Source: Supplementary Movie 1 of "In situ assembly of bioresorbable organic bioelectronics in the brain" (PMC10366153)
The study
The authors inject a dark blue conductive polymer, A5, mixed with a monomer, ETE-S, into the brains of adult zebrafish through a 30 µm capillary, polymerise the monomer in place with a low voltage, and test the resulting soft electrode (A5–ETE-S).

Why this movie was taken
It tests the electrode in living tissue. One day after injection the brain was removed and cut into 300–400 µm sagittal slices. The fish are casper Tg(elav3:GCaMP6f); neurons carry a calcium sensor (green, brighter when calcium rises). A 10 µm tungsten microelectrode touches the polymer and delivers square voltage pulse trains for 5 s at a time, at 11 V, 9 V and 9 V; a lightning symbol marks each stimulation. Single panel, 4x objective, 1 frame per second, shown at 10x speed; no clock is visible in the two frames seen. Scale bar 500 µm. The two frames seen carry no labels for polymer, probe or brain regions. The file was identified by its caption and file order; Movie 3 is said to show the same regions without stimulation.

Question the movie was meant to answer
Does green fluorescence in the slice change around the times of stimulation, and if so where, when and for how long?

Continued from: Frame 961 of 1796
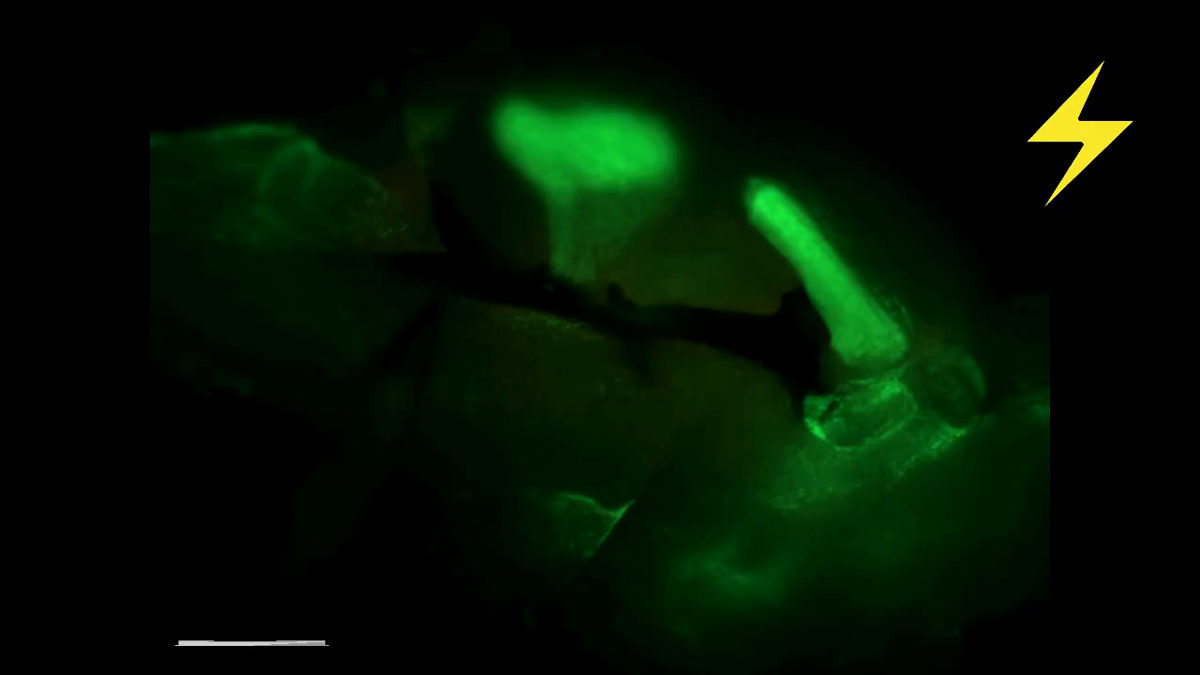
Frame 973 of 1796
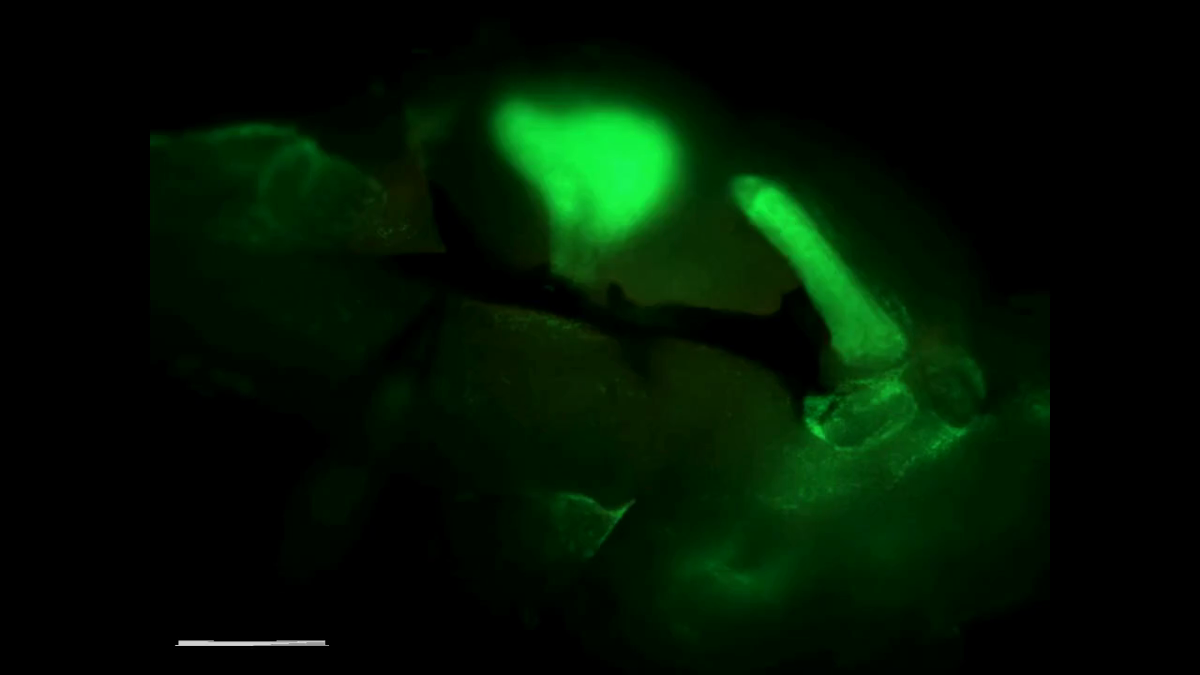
The fan-shaped territory's neurons keep recruiting their neighbours, now down toward the stem. The calcium front advances roughly 180 µm, quickly through the first half and then more slowly but steadily, at about 30–40 µm/s if three file frames make one second. Cells already lit brighten too, so calcium is still accumulating behind the front. The lower stem has brightened only weakly so far.

This territory now behaves unlike its first response: its corner, which was clearing before that train ended, stays bright after the symbol disappears. The activity has probably become self-sustaining, as the band's did, which fits a local threshold for regenerative spread being crossed. The slow descent, near 2 mm per minute, suits spreading depolarisation driven by potassium and glutamate much better than the fast crossing of the upper part did. The two may be stages of one event: a near-synchronous discharge first, then diffusion-driven spread.

The band's front fills most of its remaining tip, while its middle and base have begun to dim slightly. The tissue between the territories brightens a little and diffusely, and the small round lobe shows almost no rise.

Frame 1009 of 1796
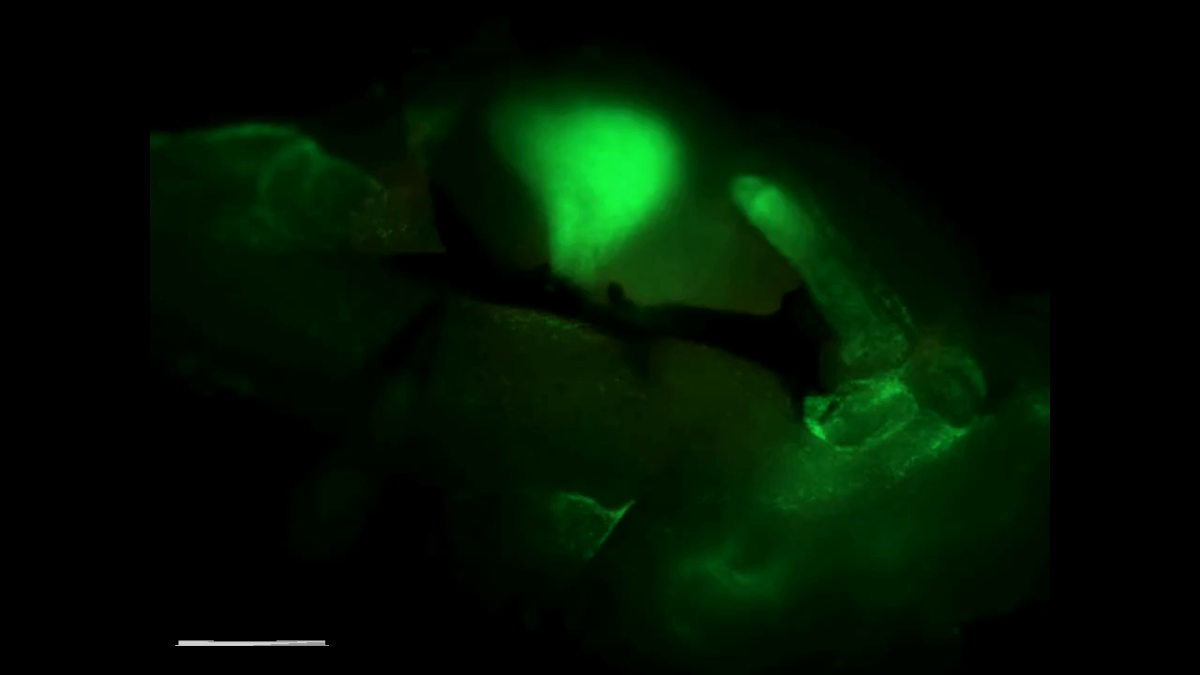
The long band's neurons recover while the fan-shaped territory is still recruiting. In the band, GCaMP signal falls first in the lower middle and base and last near the tip. The stretches no longer stay active for equal times: near the base the response lasts about 11 seconds and toward the tip about 18, if three file frames make one second. After the first train these durations were nearly uniform, so the base may now repolarise sooner, or the tip's cells may hold their depolarisation longer.

In the fan, the wave runs roughly another 100–150 µm down the stem to the dark cleft early in the interval; the lower stem was recruited late, not inexcitable. The corner that led now fades while the main body stays bright, giving this territory a recovering rear too. Continued spread after the symbol's disappearance supports a regenerative process such as spreading depolarisation, though an afterdischarge remains possible.

Tissue between the territories brightens further, faintly and diffusely, beside the fan. With no sharp front there, light scattered from the fan is at least as likely as weak neuronal recruitment.

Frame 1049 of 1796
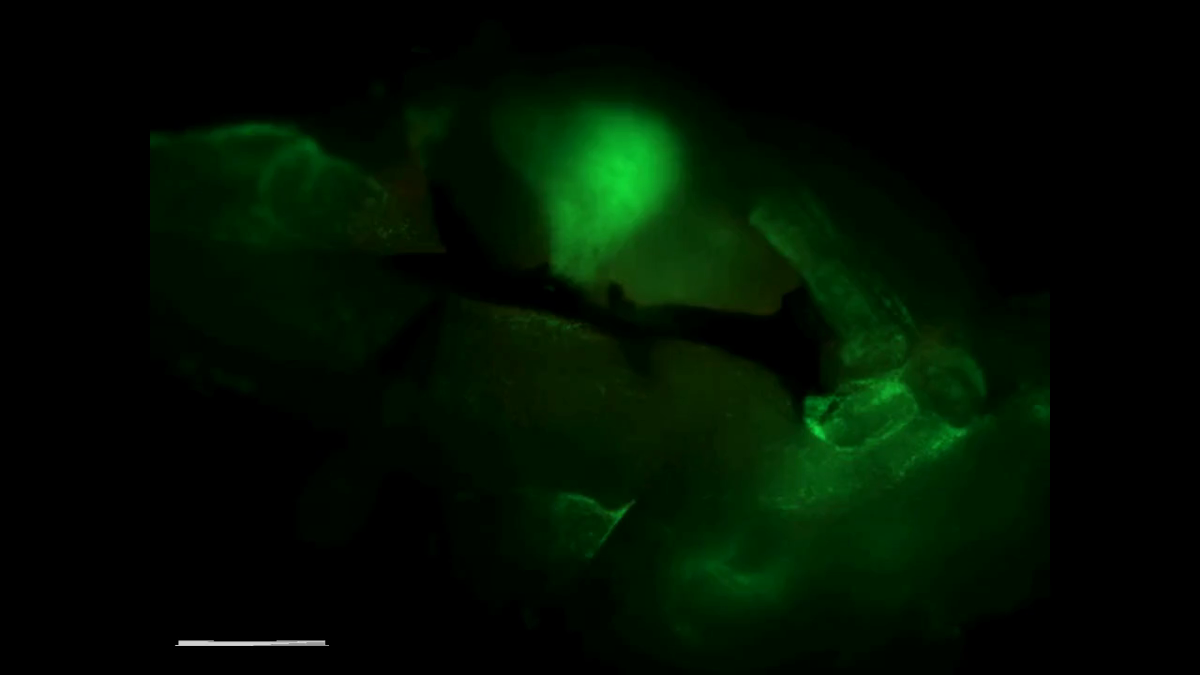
The fan-shaped territory's neurons have stopped recruiting and are now exporting calcium. The leading corner clears first, and the loss then moves inward across the body, leaving its far side brightest. The stem dims too, although it was recruited late, so recovery here does not simply replay recruitment; the stem's weaker calcium load may clear sooner. The decline is gradual and incomplete, suggesting that cells across this large mass repolarise at different times, perhaps with slower potassium and glutamate clearance in its interior.

The band's curved tip loses its signal within the first half of the interval, returning the whole band near rest. The two territories therefore recover independently.

The tissue between them does not dim with the fan and, if anything, brightens slightly toward the band. Scattered light should have fallen with its source, so I now favour weak, diffuse recruitment, in sparse or deep neurons or in axons, over my earlier scatter explanation. The lack of a sharp front still leaves its route unresolved.

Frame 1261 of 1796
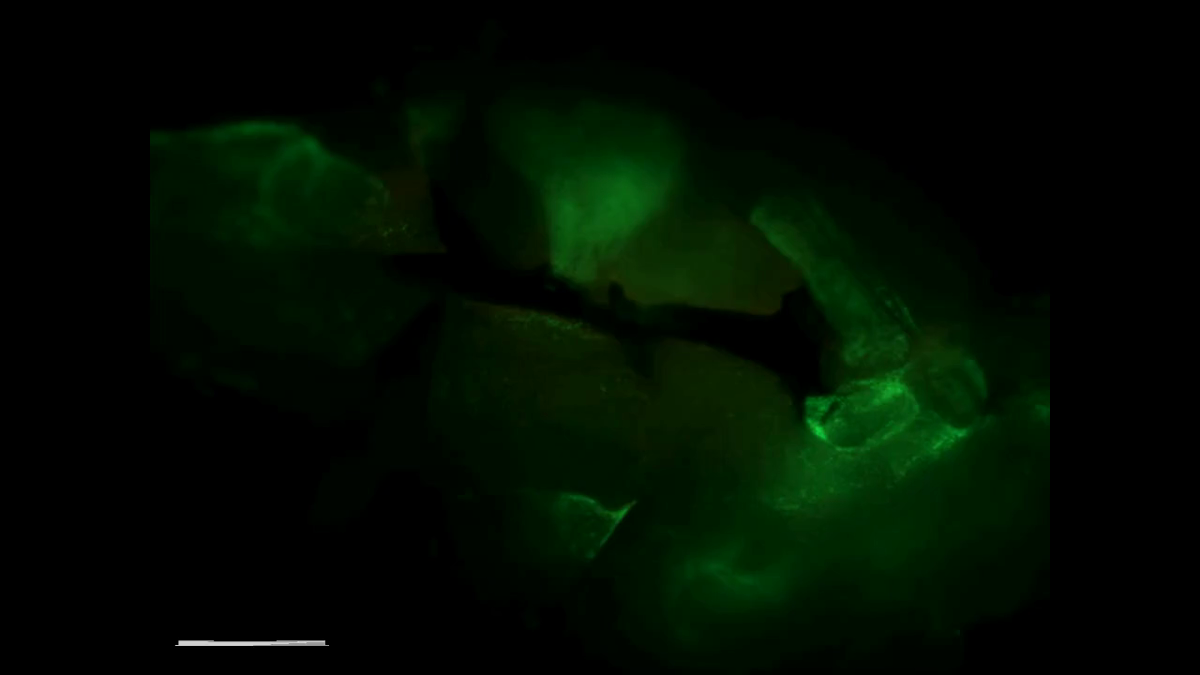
The fan-shaped territory's neurons finish most of their recovery, exporting calcium quickly over about the first third of the interval and ever more slowly after that. The upper part returns almost to rest. The lower body does not: it was last to lose half its signal, later than the stem that was recruited after it, and at the end it still glows at nearly twice its level before this train, edging down. Its cells are probably still clearing a large calcium load, or sit in a deep mass where extrusion and potassium clearance are slow.

If three file frames make one second, the upper fan stayed strongly active for 15–35 seconds and the lower body for about 40, well beyond the pulses, with a residue that lasts minutes. That suits a long depolarisation and a slow restoration of ion gradients by energy-dependent pumps, though the fluorescence cannot prove it.

The tissue between the territories also dims, later and more gently than the fan, consistent with weak recruitment of its own. The band and small round lobe stay at rest, and no stimulation symbol is present.

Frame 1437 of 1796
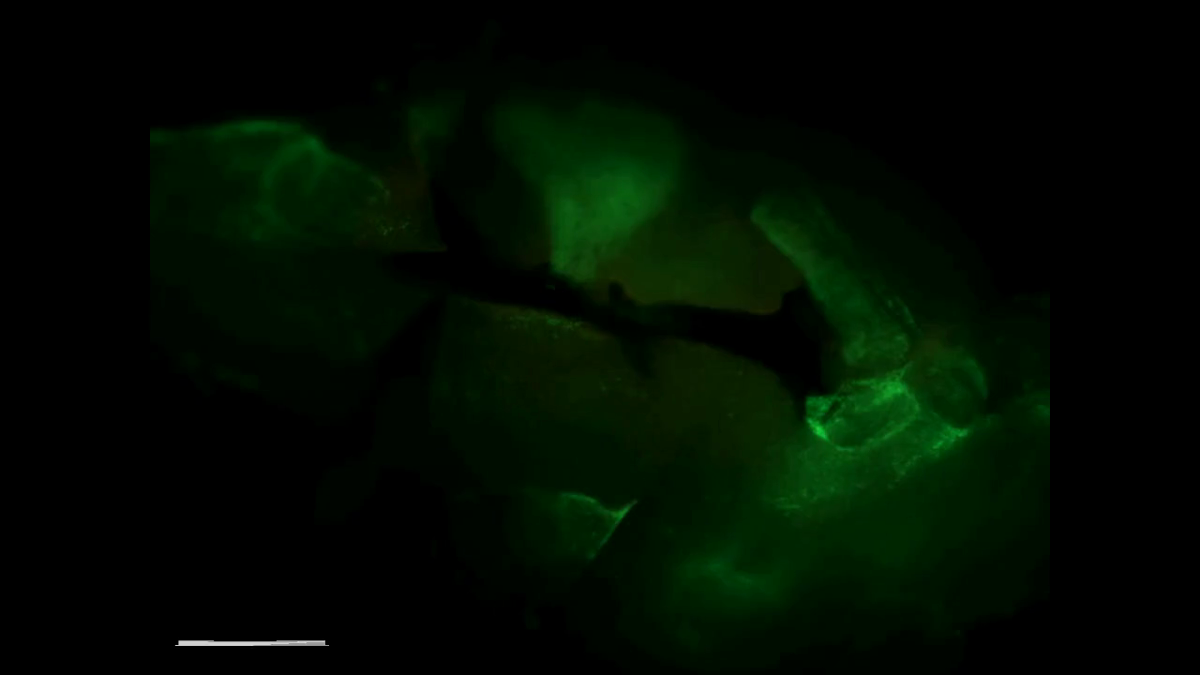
The slice's neurons are mostly at rest, with no stimulation symbol present, but a small group in the band fires on its own. Partway through the interval a spot about 60–70 µm across, at the edge of the band's middle, brightens by roughly a fifth within a second or two, then fades over several seconds without recruiting its neighbours. It lies at the place where the band's response to the second train began. This stretch therefore seems to have an unusually low threshold, close to firing even without pulses, and a few active cells here are not enough to start a wave.

The fan-shaped territory's lower body keeps dimming slowly but still glows well above its level before the second train, so its cells have not returned to their earlier rest. The likeliest reading is slow calcium clearance after a heavy load. The tissue between it and the band fades too. The small round lobe holds steady.

No large wave has started by itself, which supports the pulses as the trigger of the earlier ones. Whether the lower fan, still loaded, can be recruited again is unknown. The third train would test that.

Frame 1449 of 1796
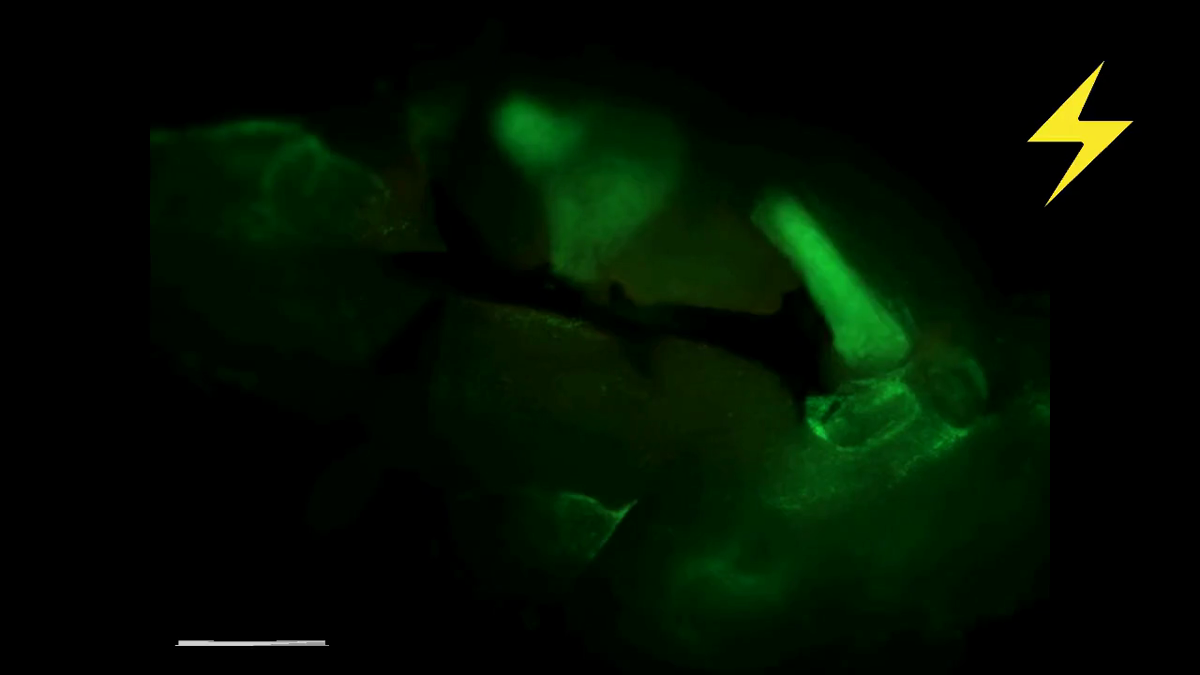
The neurons answer a third stimulation symbol, so both territories have recovered excitability. Three large responses, each starting within about a second of a symbol, make chance spontaneous waves an unlikely cause, even though a spot in the band has just shown it can fire alone. The fan-shaped territory's corner and the band's middle start together, at or just before the image that first shows the symbol. Activity then begins spreading from the corner toward the body, which shows no rise yet; whether the body is still refractory remains open.

In the long band, calcium first builds along the middle, around that spontaneously active spot, while the base stays near rest. The base then joins within about a second over some 150 µm, while activity also extends toward the tip. The middle probably has the lowest threshold, or the strongest drive, as in the second response. The run into the base, about 170 µm/s if three file frames make one second, is faster than typical spreading depolarisation, so near-synchronous firing through synapses, or pulse-driven input crossing threshold, deserves weight. Slower potassium- and glutamate-driven spread could follow.

The tissue between the territories and the small round lobe show at most a slight rise, so recruitment remains selective.

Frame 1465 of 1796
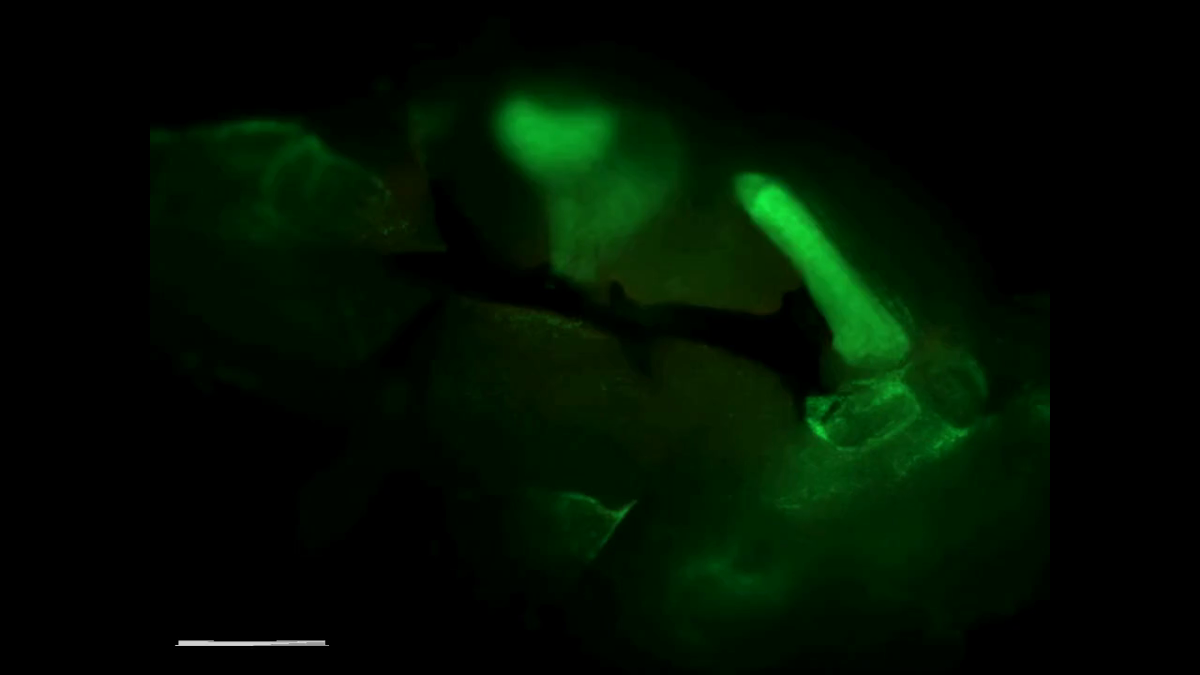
The band's neurons complete their recruitment while the fan-shaped territory's corner keeps drawing in neighbours. In the band, calcium advances another 100–150 µm into the curved tip within about the first half of the interval, at about 120 µm/s if three file frames make one second, then halts where the layer appears to end. The tip's extreme stays weaker than the stretch behind it, as in the earlier trains, perhaps because fewer of its cells are active or lie in the slice. The middle and base are starting to dim.

In the fan, activity spreads sideways by roughly 180 µm, slowly and steadily, and the corner keeps brightening as the symbol disappears. This front moves at about 35–40 µm/s, a little over 2 mm per minute, as spreading depolarisation does elsewhere (PMC5602748). During the second train the same tissue was crossed several times faster, so the same cells seem able to recruit one another in a quick, near-synchronous way or by slow spread.

The fan's lower body and stem show no front yet, and the far upper part is still near rest, whereas the second train had recruited the whole upper part before its symbol disappeared. With voltage reported as equal, partly lowered excitability after the last wave could explain the slower response. The small round lobe and intervening tissue rise only slightly.

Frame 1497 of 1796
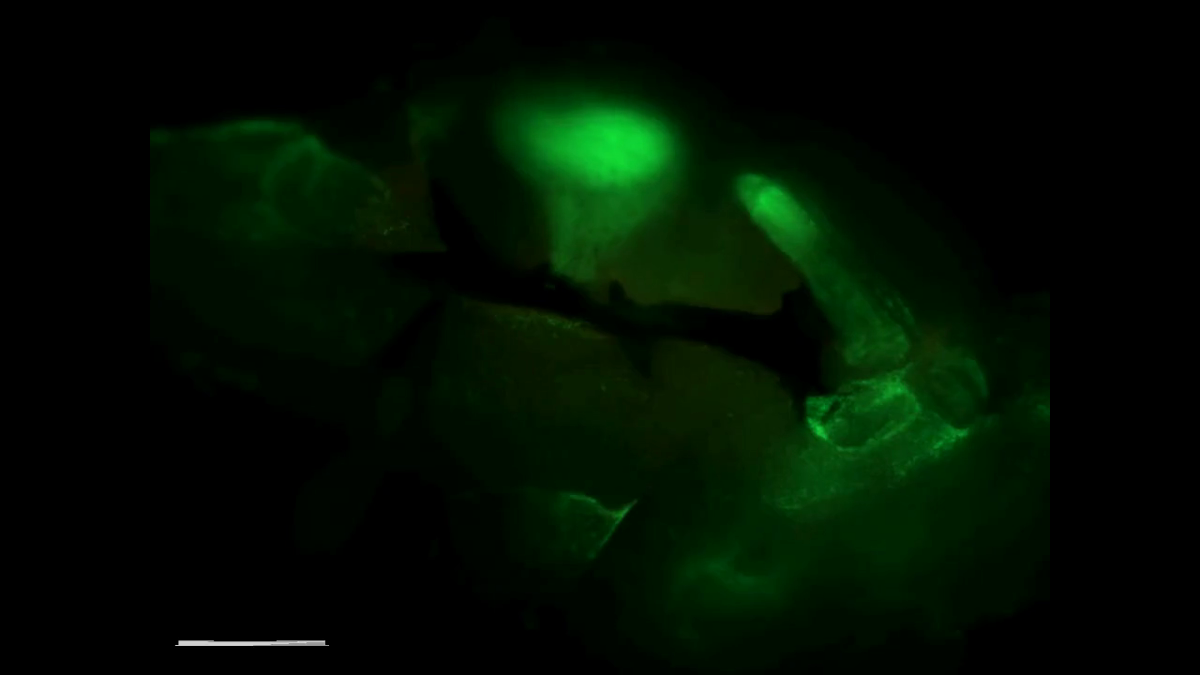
The fan-shaped territory's neurons keep recruiting one another without the pulses, while the band's neurons already export their calcium. In the fan, activity crosses the upper part by about another 200 µm and reaches the far edge by about the middle of the interval, at much the same slow pace as before, as cells behind the front keep brightening. It also edges downward by some 150 µm. The upper body was therefore late, not refractory, though its slower recruitment could still reflect partly lowered excitability. The lower body and stem show no clear front. The corner loses more than half its added signal, so the wave again has a recovering rear, as expected of self-sustained spread such as spreading depolarisation.

In the band, signal falls first in the lower middle, about a second later at the base, then toward the tip, leaving a dimming patch just behind the tip. The base stays lit for less time than the tip, as after the second train, which suggests that its cells repolarise sooner or were less deeply depolarised. The intervening tissue holds its slight rise.

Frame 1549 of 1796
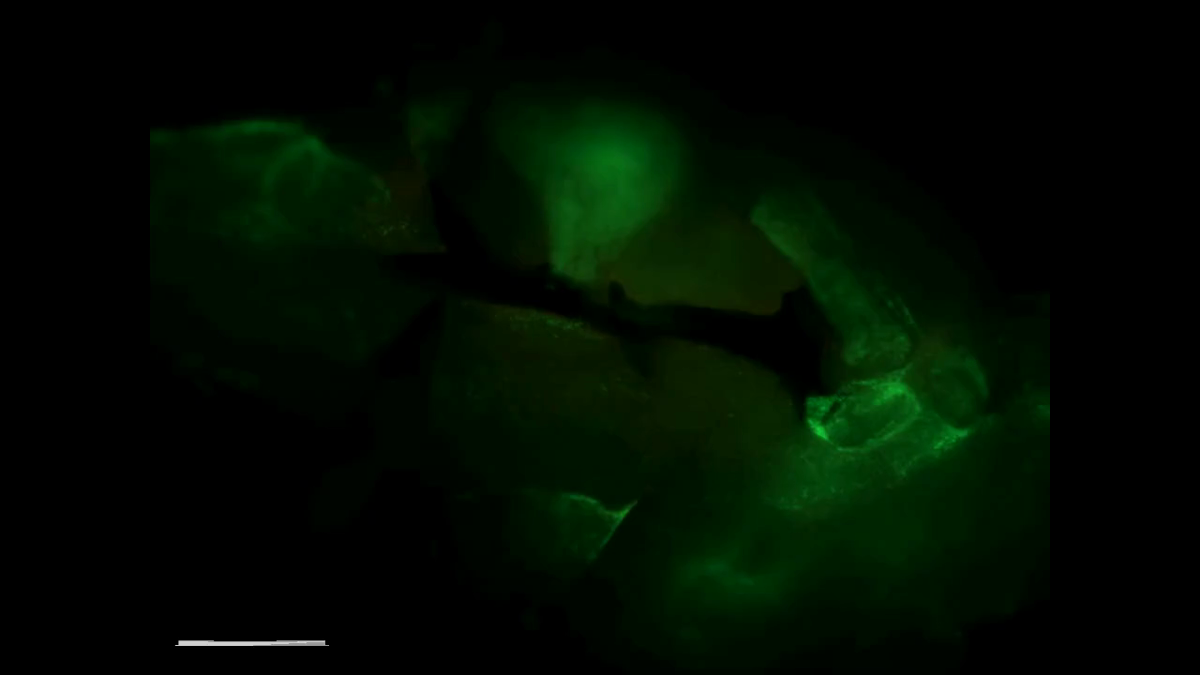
The fan-shaped territory's neurons stop recruiting and export their calcium before any clear front enters the lower body or stem. The signal falls first on the side of the leading corner, shrinking to a patch in the far upper body that keeps fading. Within this upper part, cells recover broadly in the order they were recruited.

This wave ended where the second one carried on to the cleft, although the voltage is reported as equal. The lower body, which was still brighter than normal when this train began, probably remains harder to excite after its earlier long depolarisation, or the upper cells released too little potassium and glutamate to push their neighbours past threshold. The failure suggests that spread depends on local tissue state, not stimulus strength alone.

In the band, the last patch behind the tip clears early in the interval, completing the third recovery. The intervening tissue, which had brightened slightly, dims along with the fan. This time its small rise could be scattered light.

